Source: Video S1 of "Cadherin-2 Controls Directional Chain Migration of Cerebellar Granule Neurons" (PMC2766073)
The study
The authors film granule cells (GCs) in the cerebellum of living, anaesthetised zebrafish embryos by confocal time-lapse, and compare wild-type embryos with embryos lacking the adhesion molecule Cadherin-2 to test what it does in these cells.

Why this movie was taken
It is part of the basic description of wild-type GCs, before any Cadherin-2 experiment. The embryo is from the transgenic line gata1:GFP, in which GFP fills cerebellar GCs; here it is shown in grey. High-magnification view; the matching figure panels are described as lateral views. GCs arise at the upper rhombic lip; neither this nor the midbrain-hindbrain boundary is labelled in the frames supplied. The movie has two parts played one after the other: first, grey images with coloured dots marking individual GCs and arrows pointing to single GCs; second, a grey relief-like rendering with individual GCs pseudo-coloured. Dots and colours were added by the authors and are not extra markers. The first frame is stamped 50 hpf (hours post fertilization). Frame interval, total duration and scale are not given.

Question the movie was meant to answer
How do individual wild-type GCs behave over time, and how do they relate to neighbouring GCs?

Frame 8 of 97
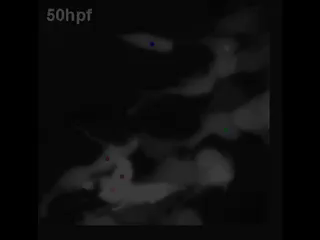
Cerebellar granule cells (GCs) are filmed here while they are young migrating neurons. From other work, they are born at the upper rhombic lip, leave it, and in zebrafish travel toward the midbrain-hindbrain boundary, extending a leading process that explores the path while the nucleus and soma are drawn along behind. Such cells can travel alone or hold on to one another, and classical cadherins such as Cadherin-2, which bind their own kind on adjacent cells, are candidates for that contact. This wild-type embryo provides the baseline: how each GC moves, and whether it keeps or exchanges neighbours.

At 50 hpf the GCs already have the shapes of motile neurons. One marked cell is a slender spindle with its soma apart from the others, though a very faint strand may link it to a neighbour. Others taper into long processes, and three marked cells lie crowded together, with thin, filopodia-like extensions projecting from their group. GFP fills the cytoplasm, so it reports cell shape but neither Cadherin-2 nor adhesion; somata that seem to touch could also overlap in depth, and unlabelled cells probably occupy the dark gaps. The overall dimness looks like a fade-in, not weak expression. Direction of travel cannot yet be read from one time point.

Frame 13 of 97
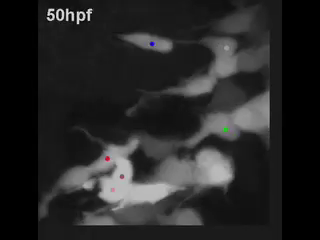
The GCs have not moved or changed shape: every soma and process keeps its place while the whole scene, including the time stamp, brightens together. This is one time point fading in, so the rise in GFP signal is not new expression and says nothing yet about motility.

The fuller exposure does firm up the earlier suspicion of a link. A thin strand now clearly spans the gap between the blunt end of the isolated spindle-shaped GC and the marked neighbour nearest it. It could be the spindle cell's trailing process, a process from the neighbour, or a contact between the two; cytoplasmic GFP cannot show whose membrane it is or whether cadherins hold it. If it is a real contact, a GC whose soma stands alone may still be tethered to another. Elsewhere, an unmarked GC's long process appears to fork, as exploring processes often do, and dimmer GFP-filled cells now appear in some of the gaps.

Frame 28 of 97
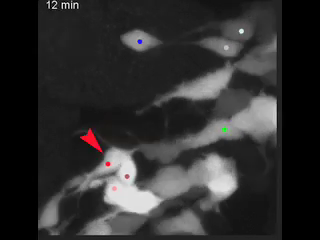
The GCs are now visibly motile, and the movie's clock reads 12 min. The once-isolated spindle cell has become lemon-shaped: its cell body has moved toward its pointed front while the front tip has not advanced, and its blunt rear now tapers into the strand. This fits nucleokinesis, in which actomyosin and microtubules probably move the nucleus into the leading process.

The strand, though faint, still seems to reach the neighbour, supporting a tether that stretches as the soma advances. That neighbour is now slender and aligned with it, and a newly marked GC also sends a process that way.

The green-dotted GC's process has thickened and reaches the dim cell ahead, while the unmarked GC's fork is down to one branch, probably by retraction. The three crowded GCs stay together, but the arrowed one has rounded and largely lost its blunt side protrusion. A soma beside it seems to have moved away, leaving drawn-out strands. Contact could still be overlap in depth.

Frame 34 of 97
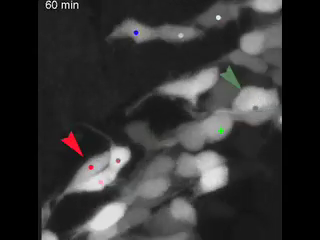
The GCs now behave as neighbours that move together and rearrange without letting go. The formerly isolated cell has hardly advanced since 12 min, and its neighbour has come up behind it, mostly between 24 and 36 min, a saltatory step such as nucleokinesis would give. The third marked GC moved first: by 24 min it lay level with that neighbour, its process reaching past it toward the front cell. It then held still while the neighbour stepped ahead, which put the three in a chain. The strand shortened into a thick bridge, so the link did not simply keep stretching as I suggested; pulling along it is possible, but a follower crawling along it would look the same. The front cell sprouted short protrusions while paused and now has a pointed leading process.

The three clustered GCs also stay together, going from a loose stack to a compact teardrop with two side by side in front and one behind. The bright cell touching them slid away as a spindle, so contact is selective or temporary. The green-dotted GC has rounded up with little net movement.

One correction: the unmarked forked "GC" is probably two cells, since two separate bodies showed at 36 min before merging in outline again.

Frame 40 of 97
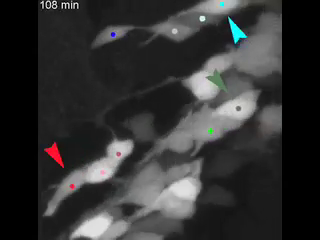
The GCs advance in turns, and neighbours stay linked while the spacing between them changes. The chain's front cell paused until about 84 min, then stepped forward while the cell behind barely moved, so the thick bridge drew out again into a thin strand. The idea of a stretching tether therefore regains support. The strand is probably the front cell's trailing process, because its rear tapers into it and the follower has a separate forward process beneath it. The third cell keeps closing up, and a fourth, newly marked GC has come up behind it.

The three-cell cluster unfolded into single file: mainly after 96 min, its leader slid ahead into its process, consistent with nucleokinesis, while its partners stayed behind in apparent contact. The grey-dotted GC first laid a process along its green-dotted neighbour, then its soma followed, as if using that cell as a substrate.

By contrast, the bright unmarked soma between these groups rounded up, its front drawing back while it kept extending a very long process. Outgrowth and soma movement can therefore uncouple, unless this outline still holds the two cells seen at 36 min and the front one merely drew back against the other. The process approaches the cluster's rear filament, but contact is unproven.

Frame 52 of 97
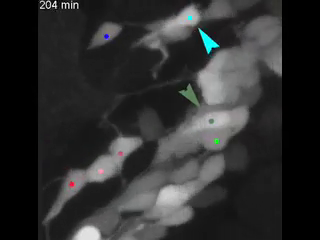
The GCs now exchange places while their groups stay together. In the chain, the fourth cell moved in two steps, at 108–120 and 132–144 min, passing the white-dotted GC in front of it and coming alongside the next, then slipped back by about a third of that advance. The grey-dotted GC likewise slid along its green-dotted neighbour, drawing level only by about 180 min, partly because the neighbour itself slipped back a little. Such sliding supports the idea that GCs use each other's surfaces as a path; it would need adhesions that are made and released repeatedly, though GFP cannot show this.

The chain's front cell finished a last short step by 120 min and then stayed nearly still. Its strand seemed interrupted around 156–168 min but was faintly visible again later, so the tether may break and re-form or become too thin to detect. A branched process from the group behind reached the bright unmarked GC's filament by 144 min, shortened, re-extended and shortened again, as probing would.

That filament also changes targets: it appears to join the three-cell cluster's rear process at 144 min, ends on a dim neighbouring GC from 156 to 192 min, and meets the cluster's process again at 204 min. Any contact is therefore temporary. The cluster's somata hardly advanced, while the leader's process narrowed and gained a fine tip. Behind the bright cell, somata have packed together.

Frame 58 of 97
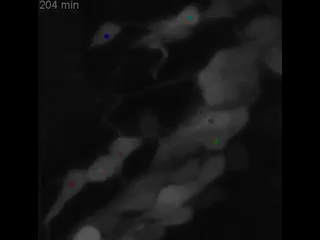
The GCs did not move or change shape: the clock stays at 204 min, and every soma and process holds its place while cells, dots and time stamp dim together. This is the first sequence fading out, so the falling GFP signal is neither loss of expression nor cell death. The long filament behind the three-cell cluster and the chain's strand sink toward the background for the same reason, which should not be read as retraction or broken contact.

The held time point shows where about 3.4 hours of movement left these wild-type cells. The three clustered GCs are still together, now in single file, and the grey- and green-dotted pair remain side by side. The chain's front cell has its soma apart, with at most a thin link behind. So neighbours mostly stayed associated while changing order and spacing, which suggests adhesion that holds yet can be remodelled. Whether Cadherin-2 provides it cannot be judged from cytoplasmic GFP in wild-type cells alone.

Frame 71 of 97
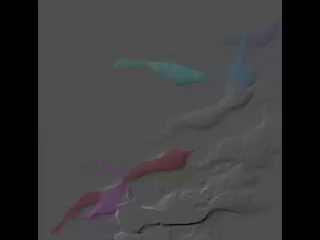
The GCs did not jump to these positions; a second sequence is fading in, and its first image shows an earlier state of the same cells. The arrangement most resembles the opening scene but matches none of the labelled time points: the slender GC, again apart from the others, has a much longer leading process than at 50 hpf. It was therefore probably recorded shortly before the first labelled time point, though no clock is visible. The change since 204 min is not migration, and the faintness is not loss of GFP.

The authors' outlines mark two GCs where the crowd lies. A rear GC tapers forward to meet a broad, angular GC, and a thin piece in the rear cell's shade emerges beyond that cell, so it is probably the rear GC's own process passing its neighbour. Fine extensions are assigned to the angular cell, so a GC touching a neighbour can probably still probe its surroundings. These are not simply the three marked GCs of the opening cluster; the bright mass beside them is not outlined yet. The slender GC shows no clear strand to its neighbour here, but relief shading and the dim exposure could hide so faint a link, so this does not argue against the tether.

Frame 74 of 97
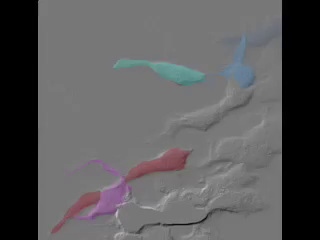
The GCs have not moved: somata and processes hold their places while the second sequence finishes fading in, so the brightening says nothing about motility or GFP expression.

At full exposure a thin link is visible behind the slender GC. The authors colour it as part of the neighbour, a rounded GC whose fine process tapers across to, or almost to, the slender cell's blunt rear. At this time point, then, the tether is probably the neighbour reaching forward rather than a trailing process of the front cell, although hand-assigned colour cannot settle whose membrane it is. The later strand could have a different origin. The neighbour also extends a thicker process in another direction, toward a faintly tinted GC, so it may be exploring two paths at once.

In the crowded pair, the angular GC sends one long, curved process away from its partner and another, short one toward the piece that is probably the rear GC's process passing it, consistent with probing while in contact.

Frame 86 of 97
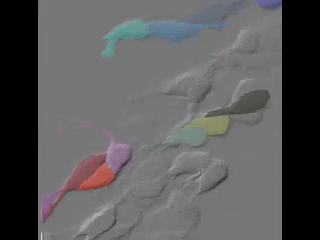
The GCs move in alternating steps and exchange partners as they go. These frames show the first part of the recording with cell outlines added, starting two time points before the first labelled one (about 24 min, if the interval was the same) and reaching the stage labelled 72 min. The added time points show that the front cell's step had already begun: its long leading process shortened as the soma filled it, after which the cell paused, sprouting short protrusions. The follower then stepped up and now abuts it, while the front cell grew a new bent process. The link is coloured first as the follower's, then as the front cell's trailing process, so both cells may contribute.

In the crowded group, the angular GC slid ahead of the rear cell and almost left the field. Two more GCs were then outlined beside the rear cell; with it they are the three marked cells that form the teardrop. They probably lay in the adjoining bright mass all along, so only the angular cell's departure is a clear change of membership, as releasable adhesion would allow. The long curved process is assigned to three cells in turn, so its ownership is uncertain.

Elsewhere, a GC lays its process along a neighbour.

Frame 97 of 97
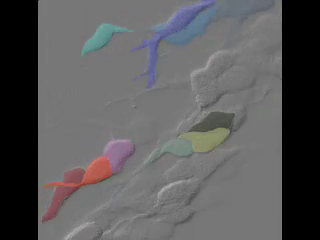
The GCs advance individually but keep travelling over and beside one another, and the outlines suggest who does what up to the stage labelled 156 min, where this version ends. In the chain, the front soma steps ahead, drawing its contact with the follower into a thin trailing process that ends with a gap, so the tether has broken or become too thin to resolve. A GC entering from behind lays its process past two chain members and its soma follows, overtaking one and drawing alongside the follower. It owns the branched process that reaches the unmarked GC's filament, probably probing it.

The dark-outlined GC similarly slides along its neighbour, which barely advances, while both stay in apparent contact with a third.

The cluster unfolds into single file, its middle cell sending a thin process across the leader. Its rear process seems to shrink to a stub, but the GFP images of the same time points still show it, so it probably faded from the relief rendering and did not retract. Its link to the unmarked GC's filament remains at most temporary. Contacts that persist yet remodel fit dynamic adhesion, but Cadherin-2's role remains untested here.

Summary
Cerebellar granule cells (GCs) migrate by extending processes and drawing the soma after them, while adhesions to neighbours probably form and release. From 50 hpf, these wild-type GCs move in alternating steps over 204 min. A cell standing apart advances by 12 min and then pauses. A third cell moves up by 24 min, then the follower steps ahead of it between 24 and 36 min, leaving the three in a chain. After about 84 min the front cell steps ahead again, drawing its bridge into a thin strand, and stops by 120 min. At 108–120 and 132–144 min a later arrival overtakes a chain member, its soma following its process, then slips partly back. Three other GCs form a teardrop by 60 min and unfold into single file, mainly after 96 min. Elsewhere, one GC slides along a neighbour that moves little until the two are level. Soma steps into leading processes fit nucleokinesis, though no nuclei are labelled. The coloured sequence is the same recording; it starts two time points before the first labelled one (about 24 min at this interval) and ends at 156 min.

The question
The movie answers this partly. Individual GCs move in steps, extend, branch and withdraw processes, and advance broadly in the direction of their leading processes. They stay near neighbours but change spacing, order and partners, often travelling along one another. Frames 28–52 show this in the GFP images, with frames 34 and 52 the clearest comparison; frames 76–97 help assign processes to cells. Frames 8–13 and 58–74 are mostly fades; 8–13 and 58 give the labelled start and end states, and 71–74 an earlier one. Cytoplasmic GFP cannot separate adhesion from close apposition or overlap in depth. A review reports that zebrafish GCs migrate in contact, in chains held together by Cadherin-2 (PMC10368569), but wild-type cells alone cannot show that role. The destination is unmarked.

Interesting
1. The bright unmarked GC's soma rounded and its front drew back while it extended a very long process, so outgrowth and soma movement may uncouple; I am moderately sure, because the outline held two bodies at 36 min. Its filament switched targets, appearing to join the three-cell group's rear process at 144 and 204 min but ending on a dim GC between. Sparse membrane and nuclear labels would test both.

2. GCs slid along neighbours, process first, perhaps using them as substrates. Overtaking is clear in the chain, while the other pair only drew level; traction on the neighbour is a moderate inference. Mosaic removal of Cadherin-2 from either partner, with tagged cadherin imaged at the contact, would test it.

3. The chain's strand thickened, thinned and seemed interrupted around 156–168 min, and its assigned owner changed. It could transmit force, guide the follower or be passive; I am unsure. Two-colour membrane labelling would show ownership, and laser cutting would test for tension.

